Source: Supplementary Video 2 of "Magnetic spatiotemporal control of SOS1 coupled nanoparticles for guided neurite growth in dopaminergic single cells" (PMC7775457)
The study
The authors express HaloTag fusion proteins of RAS-pathway signalling molecules in cultured neuron-like cells, microinject magnetic nanoparticles into the cytoplasm, and test whether a magnetic tip can be used to control where the proteins are inside the cell.

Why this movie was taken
Live human SH-SY5Y neuroblastoma cells transfected with HT-SOS1cat-Clover (HaloTag, catalytic domain of the RAS activator SOS1, green fluorescent Clover) were injected with nanoparticles lacking the HaloTag ligand, the group that binds HaloTag covalently. It is the counterpart of movies made with ligand-carrying particles. A magnetic tip on a micromanipulator is used during the recording; when it is present is not stated for this file. Single panel, widefield, 60x water objective. Colours show Clover intensity, not different markers: blue low, yellow medium, red high (bar 0 to 1066). The nanoparticles' own (rhodamine) fluorescence is not the channel shown. The printed clock runs from 0 s to 8 min 30 s, apparently about 10 s per frame. Scale bar 20 µm.

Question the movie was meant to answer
Does the distribution or intensity of the Clover signal in the cells change during the magnetic manipulation, and if so, where and when?

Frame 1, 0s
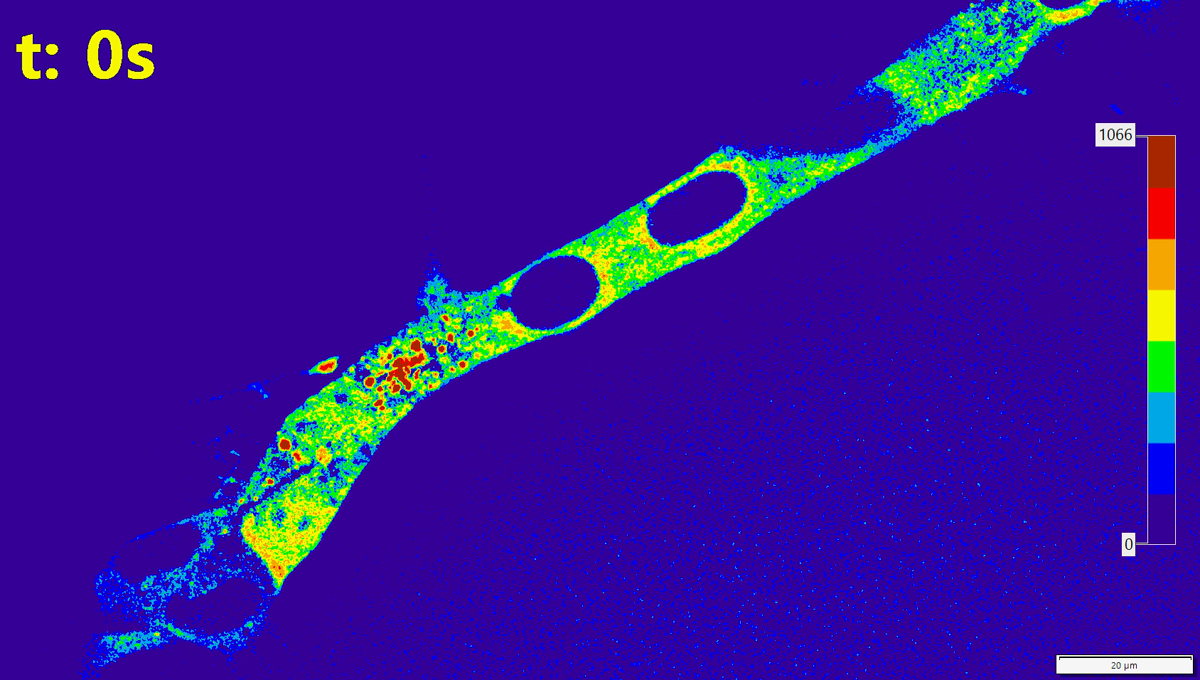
These neuroblastoma cells carry the catalytic part of SOS1, the exchange factor that makes RAS release GDP and so load GTP. RAS sits on membranes, and full-length SOS1 is normally brought to it by adaptors and lipid-binding domains. The isolated catalytic fragment lacks most of that targeting, so it should stay largely soluble until something carries it to a membrane. HaloTag is meant to be the handle for a magnetic particle, but the particles injected here lack the ligand. If covalent capture is required, pulling on them should leave the protein behind.

At the start, SOS1cat fills a chain of elongated cells with no obvious plasma-membrane rim. It is excluded from the two oval middle nuclei and from those of the dim lower neighbours, as expected for a fusion of about 120 kDa (PMC6787644), well above the 40-60 kDa often quoted for passive passage through nuclear pores (PMC9437005). Two lower nuclei probably break this rule: one just beyond the puncta, one filling most of the bright lower lobe. The particles leave both as dark ovals in the companion recording of this field (Supplementary Video 3), yet SOS1cat is about as bright there as in cytoplasm, around darker spots that are probably nucleoli. Trapping as the envelope re-formed after division, a leaky envelope or cleavage of the fusion could each explain it. I can't tell whether the middle nuclei belong to one binucleate cell or two abutting ones.

A cluster of very bright puncta lies below the middle nuclei. The particles are not enriched there, so particle clumps are unlikely; aggregates, lysosomes or autophagic bodies remain possible. No tip is in view, so this is the baseline.

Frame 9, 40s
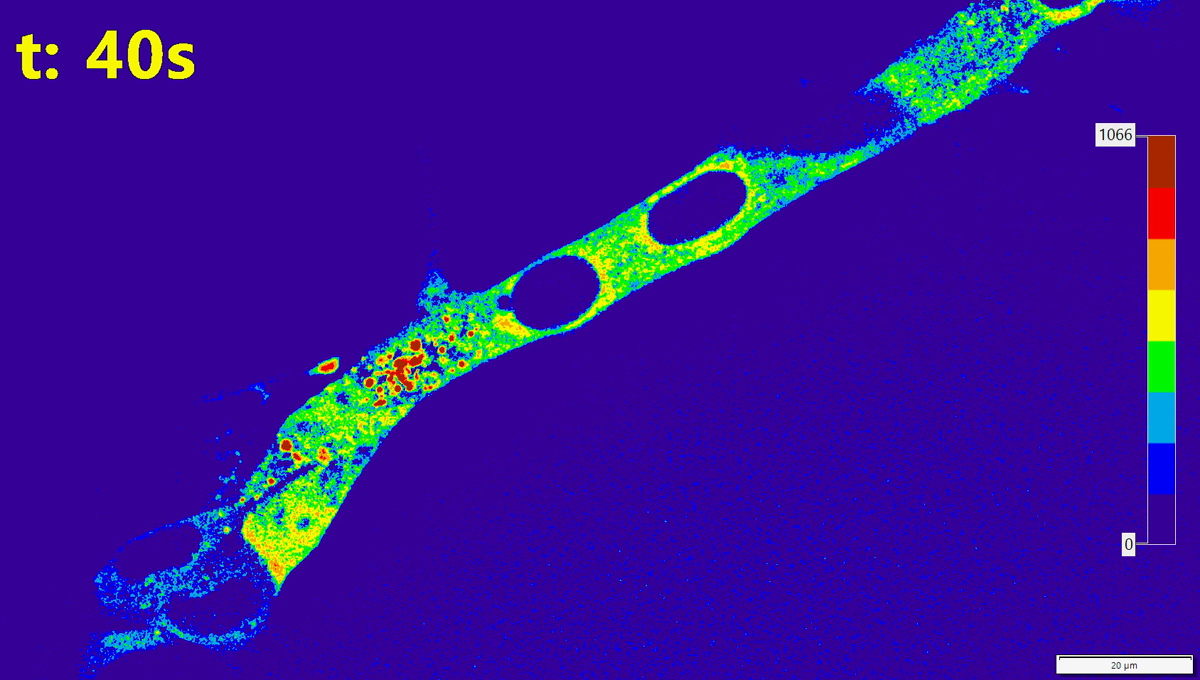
SOS1cat holds its distribution over these 40 s: it still fills the cytoplasm and the two lower nuclei, stays out of the two middle nuclei, and builds up neither on one side of a cell nor at the plasma membrane. A soluble protein of this size can typically diffuse several micrometres within seconds, so the even spread in the cytoplasm is probably maintained by constant molecular exchange. The contrast between filled and empty nuclei is just as stable, so any crossing of the nuclear envelopes is too slow to see here. No tip has come into view, so this extends the baseline and does not yet test whether a magnetic pull fails without the ligand.

The bright puncta keep nearly the same arrangement, with no shared drift. That argues against free diffusion and suggests they are large, crowded or tethered. It fits aggregates, but clustered lysosomes can also sit still this long, so their identity remains open. The bright cells dim by only a few percent while the speckle outside fades too, so this should not be read as protein loss.

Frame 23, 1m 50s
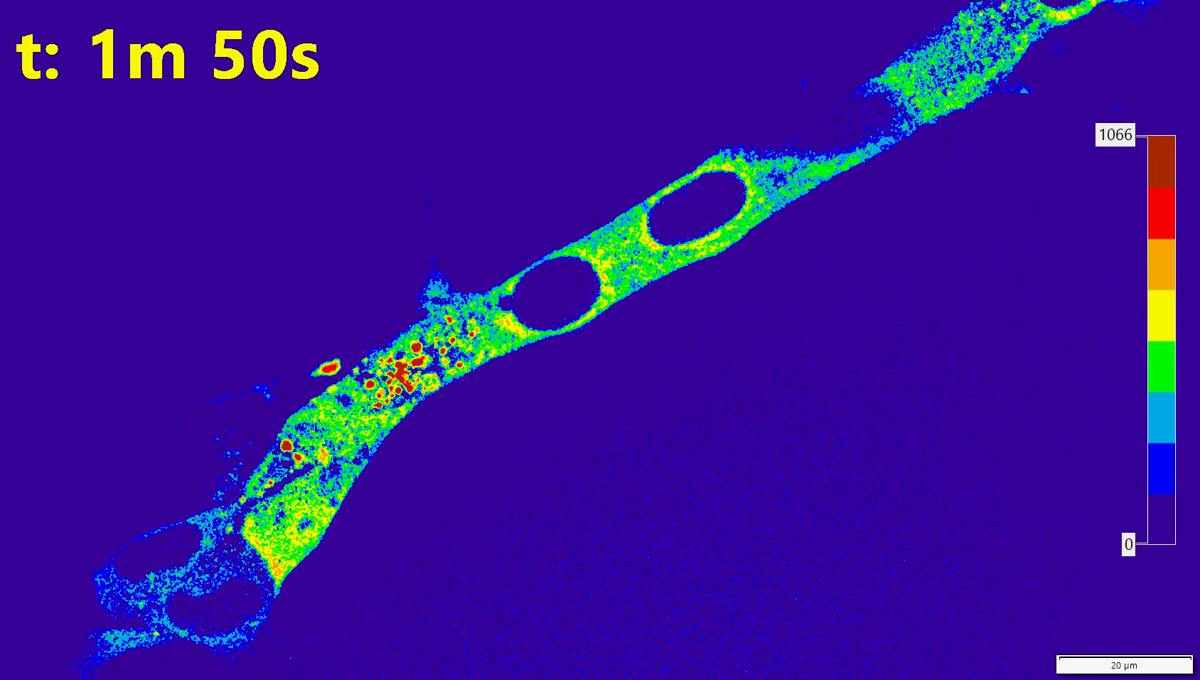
SOS1cat stays dispersed while the magnet arrives. At 1 min 50 s the faint speckle vanishes from the part of the cell-free area farthest from the cells, as expected if the tip now blocks light there. The companion particle recording (Supplementary Video 4) confirms it: an out-of-focus tip appears at the same time, and particles had begun moving toward that side before it came into view. In the cytoplasm between the middle nuclei, the particle signal on the tip-facing flank rises from about equal to the far flank to about 2.5 times as bright by 1 min 40 s. SOS1cat keeps a near-to-far ratio of about 1.1, so the particles move through the cytosol without taking it along, which is what missing covalent capture predicts.

The bright cells fade by about 5-9% with no compensating gain. Photobleaching is the likeliest cause, although the dim lower neighbours do not fade. The puncta shift slightly relative to one another while the cluster stays put, fitting separate bodies jostling in a crowded region. Clover is substantially quenched at lysosomal pH, so fully acidic lysosomes filled with intact Clover are less likely; aggregates, less acidic autophagic bodies or autofluorescent material remain possible.

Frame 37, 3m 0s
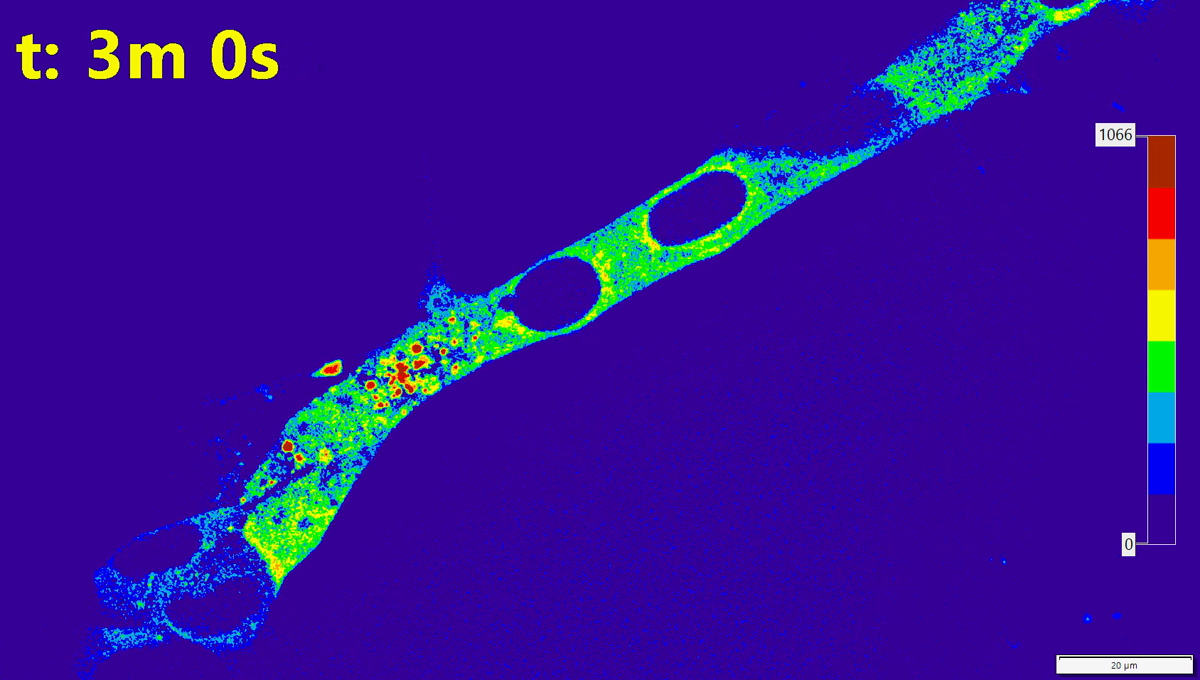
SOS1cat stays dispersed with the magnet nearby. By 3 min a few faint specks stand in the shadowed area beside the cells; the companion particle recording shows that they sit on the tip. There the particles now line the tip-facing side of the chain, about three times brighter on the near flank than on the far flank between the middle nuclei. SOS1cat is still nearly even across the same cytoplasm (ratio about 1.1), so the protein is not following the particles.

The cells themselves yield a little. The tip-facing edge, the middle nuclei and the puncta sit a few tenths of a micrometre closer to the tip than at the start. The dim neighbours do not share this shift, so stage drift is unlikely; probably the particles push on membrane or cytoskeleton and bend the chain.

The bright cells lose another 4-7%, and the top-intensity area of the puncta has about halved since the start, as expected if their fluorophore bleaches. The two dark spots in the lower lobe's nucleus hold their places, as nucleoli should. One equally bright body beside the cell outline neither moves nor fades clearly; it may be debris or unrelated autofluorescent material.

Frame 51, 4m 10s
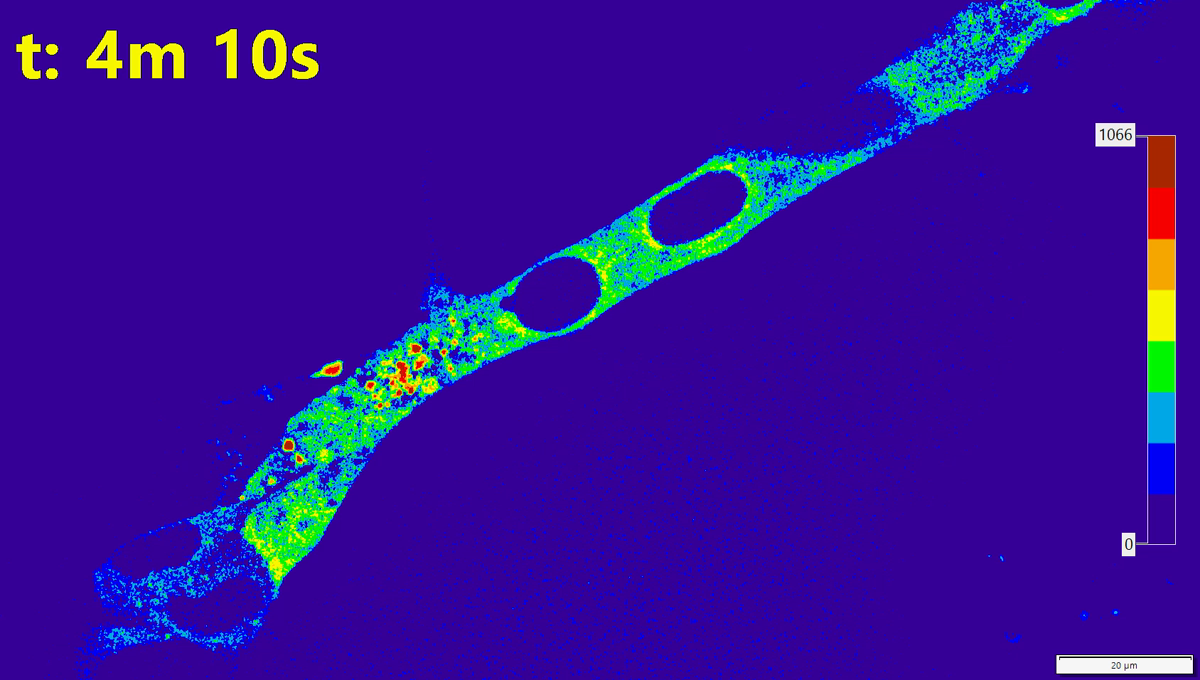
SOS1cat stays dispersed in the cytosol, and its slow decline continues without redistribution under a sustained pull. The tip's shadow and specks stay close to their 3 min position, and the companion recording keeps particles about three times brighter on the tip-facing flank between the middle nuclei. SOS1cat there still differs by less than 10% between flanks. Seventy more seconds of pulling therefore give no detectable capture.

The cytoplasm around the middle nuclei, both lower nuclei and the upper cell dim by roughly 4-7%. The dim neighbours do not, so the fading is not shared by every cell. The upper cell and the bright chain hold particles and the dim neighbours hold hardly any. Bleaching still fits the bright cells best, and weak stray light might hide it in cells near the bottom of the scale. The lower lobe's bright pointed end is cytoplasm outside its nucleus; it fades too instead of growing.

A narrow SOS1cat-poor cleft persists between the two lower nuclei. It excludes particles as well, so it is probably a gap between cells or a fold in one cell. It does not cut across the whole width, so these nuclei may share cytoplasm on the tip-facing side. The puncta make only small local shifts, consistent with confinement.

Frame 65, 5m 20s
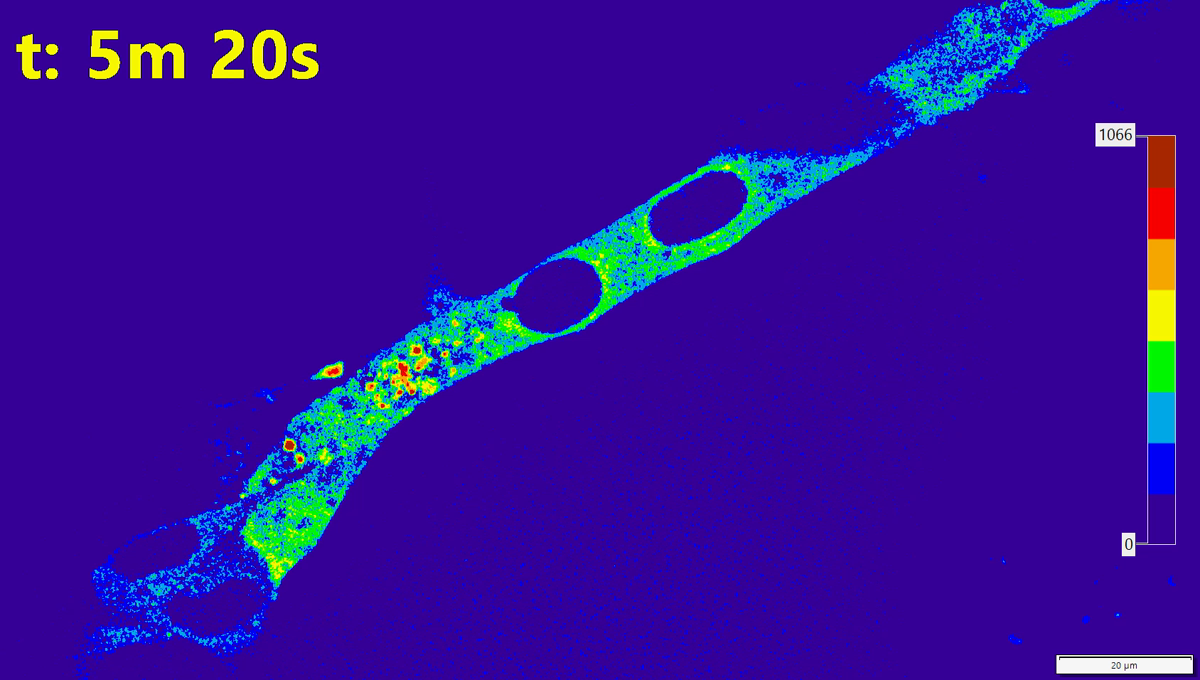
SOS1cat remains dispersed and keeps slowly fading, with the tip still holding its position. The cytoplasm around the middle nuclei, the two lower nuclei and the upper cell lose another 5-10%, with no compensating bright zone and no signal entering the empty nuclei. In the companion recording the particles remain about three times brighter on the tip-facing flank, while SOS1cat stays nearly even, so there is still no magnetic collection.

Leakage through a microinjection wound could also drain a soluble protein. The upper cell cannot rule this out, because it holds particles too, and the dim neighbours, which hold hardly any, do not fade. Against leakage, the outlines hold without blebbing or retraction, and the puncta cluster, which should not leak out, dims in parallel. Bleaching remains more likely for the bright cells.

The puncta keep their places apart from small local shifts, although the cluster is carried slightly further toward the tip along with the surrounding cell. That fits bodies embedded in crowded or tethered cytoplasm, not bodies pulled through it. The nucleolus-like spots in the lower lobe's nucleus stay put and the cleft persists.

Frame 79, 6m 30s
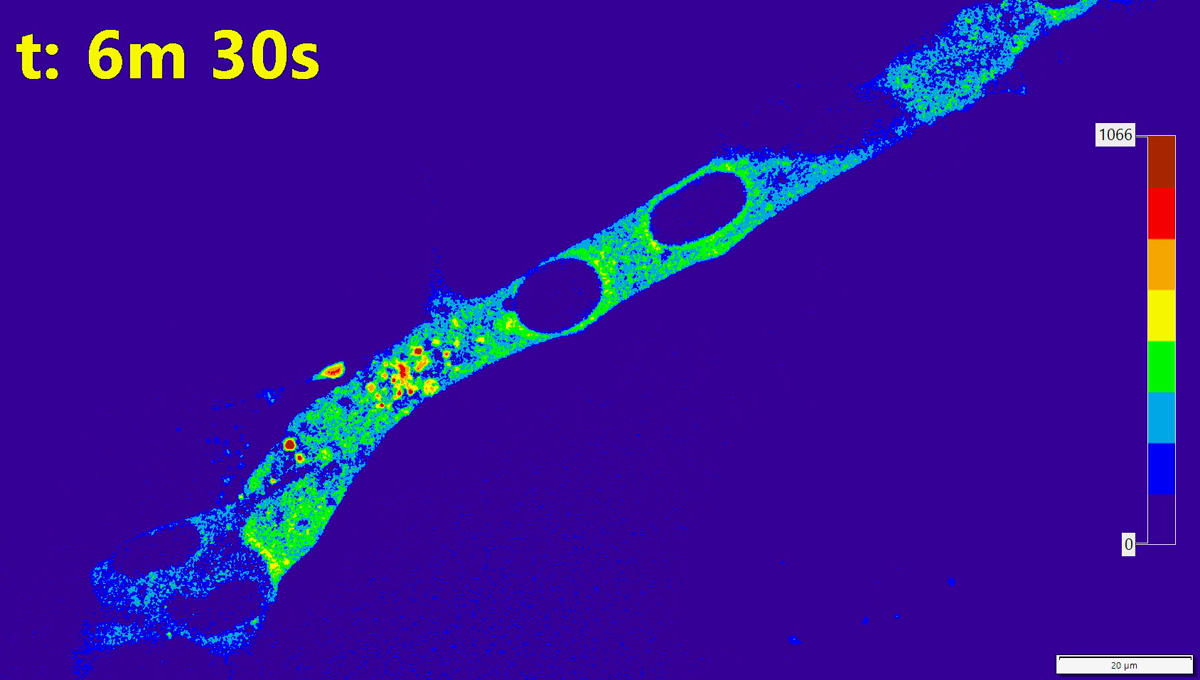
The magnet moves closer, and SOS1cat still does not follow. At 5 min 40 s the tip's specks and shadow jump about 33 µm nearer to the lower cells. In the companion recording the particles respond: between the middle nuclei their near-to-far ratio rises from about 3 to above 4. SOS1cat's ratio stays at about 1.06. The pull does reach the cells, because the tip-facing edge there now lies about 0.5 µm closer to the tip than at the start.

From about 5 min 50 s a narrow strip along the lower lobe's border with the dim neighbours sits roughly 5-7% above its earlier trend. This strip is on the flank facing away from the tip, so direct pulling toward the magnet is an unlikely cause. The dim neighbours also brighten slightly and fading pauses in several cells, just after the tip moved. Stray light from the tip, a small change in cell thickness or focus, or cell bending fits better than capture.

Elsewhere, the cytoplasm around the middle nuclei and the upper cell look nearly unchanged, and the empty nuclei stay empty. The puncta hold their arrangement; since particles are not enriched in them, their stillness says little about particle movement.

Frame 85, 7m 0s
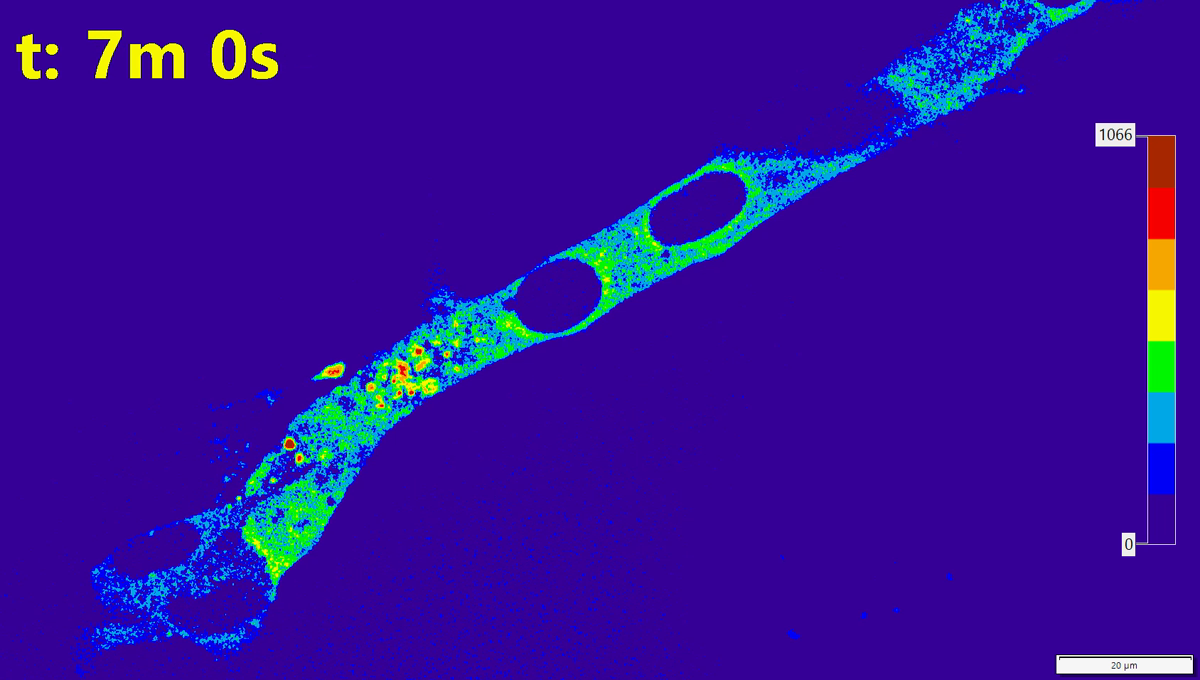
SOS1cat stays dispersed with the tip still close. The strip along the lower lobe's border looks patchier, but its mean signal is almost unchanged over these 30 s, so it neither builds nor clearly retreats. Sustained capture by a steady pull should make such a zone grow, and toward the tip; this one sits on the opposite flank and does not grow. That supports stray light, local thickness or cell bending over collection.

The particles, in the companion recording, remain piled along the tip-facing side of the upper chain. A second particle-rich band lies along the far flank beside the puncta, continuous with a neighbouring cell that contains particles but no visible SOS1cat. That band is probably the neighbour's own process, so it should not be read as SOS1cat-expressing cytoplasm moving away from the tip.

Slight fading of up to about 4% is visible again in the middle and upper cells, which fits bleaching better than export toward one site. The middle nuclei stay empty, the lower nuclei stay filled, and the puncta keep their arrangement, so neither the soluble protein nor these larger bodies show directed movement.

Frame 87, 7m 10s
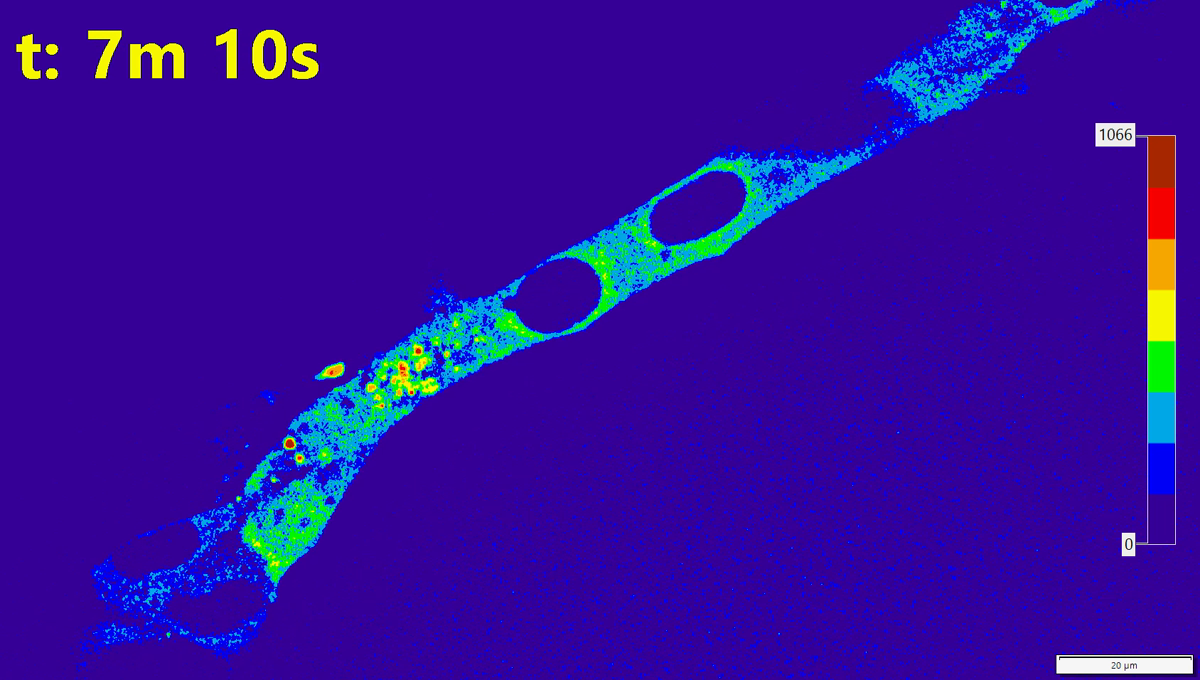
The magnet is withdrawn, and SOS1cat keeps its layout. Between 7 min and 7 min 10 s the tip's specks disappear and the faint speckle returns across the area it had shadowed; in the companion recording the tip is gone from the field. If the pull had been holding SOS1cat somewhere, release should let it spread back. No such wave appears: the cytoplasm between the middle nuclei stays even from flank to flank, the middle nuclei remain empty, and the lower nuclei remain filled.

Most labelled regions darken together at this moment, by about 2-6% in the bright cells and about 14% in the dim neighbours. So large a drop in 10 s, timed with withdrawal, is probably the loss of light the tip had scattered into the image and not protein loss. The strip along the lower lobe's border falls by about 5-6% in the same step, which supports the same explanation for much of its earlier gain.

The tip-facing edge eases back by about 0.1 µm, probably elastic recoil of a chain that had been gently pulled, although this is near the limit of measurement. The puncta hold their places.

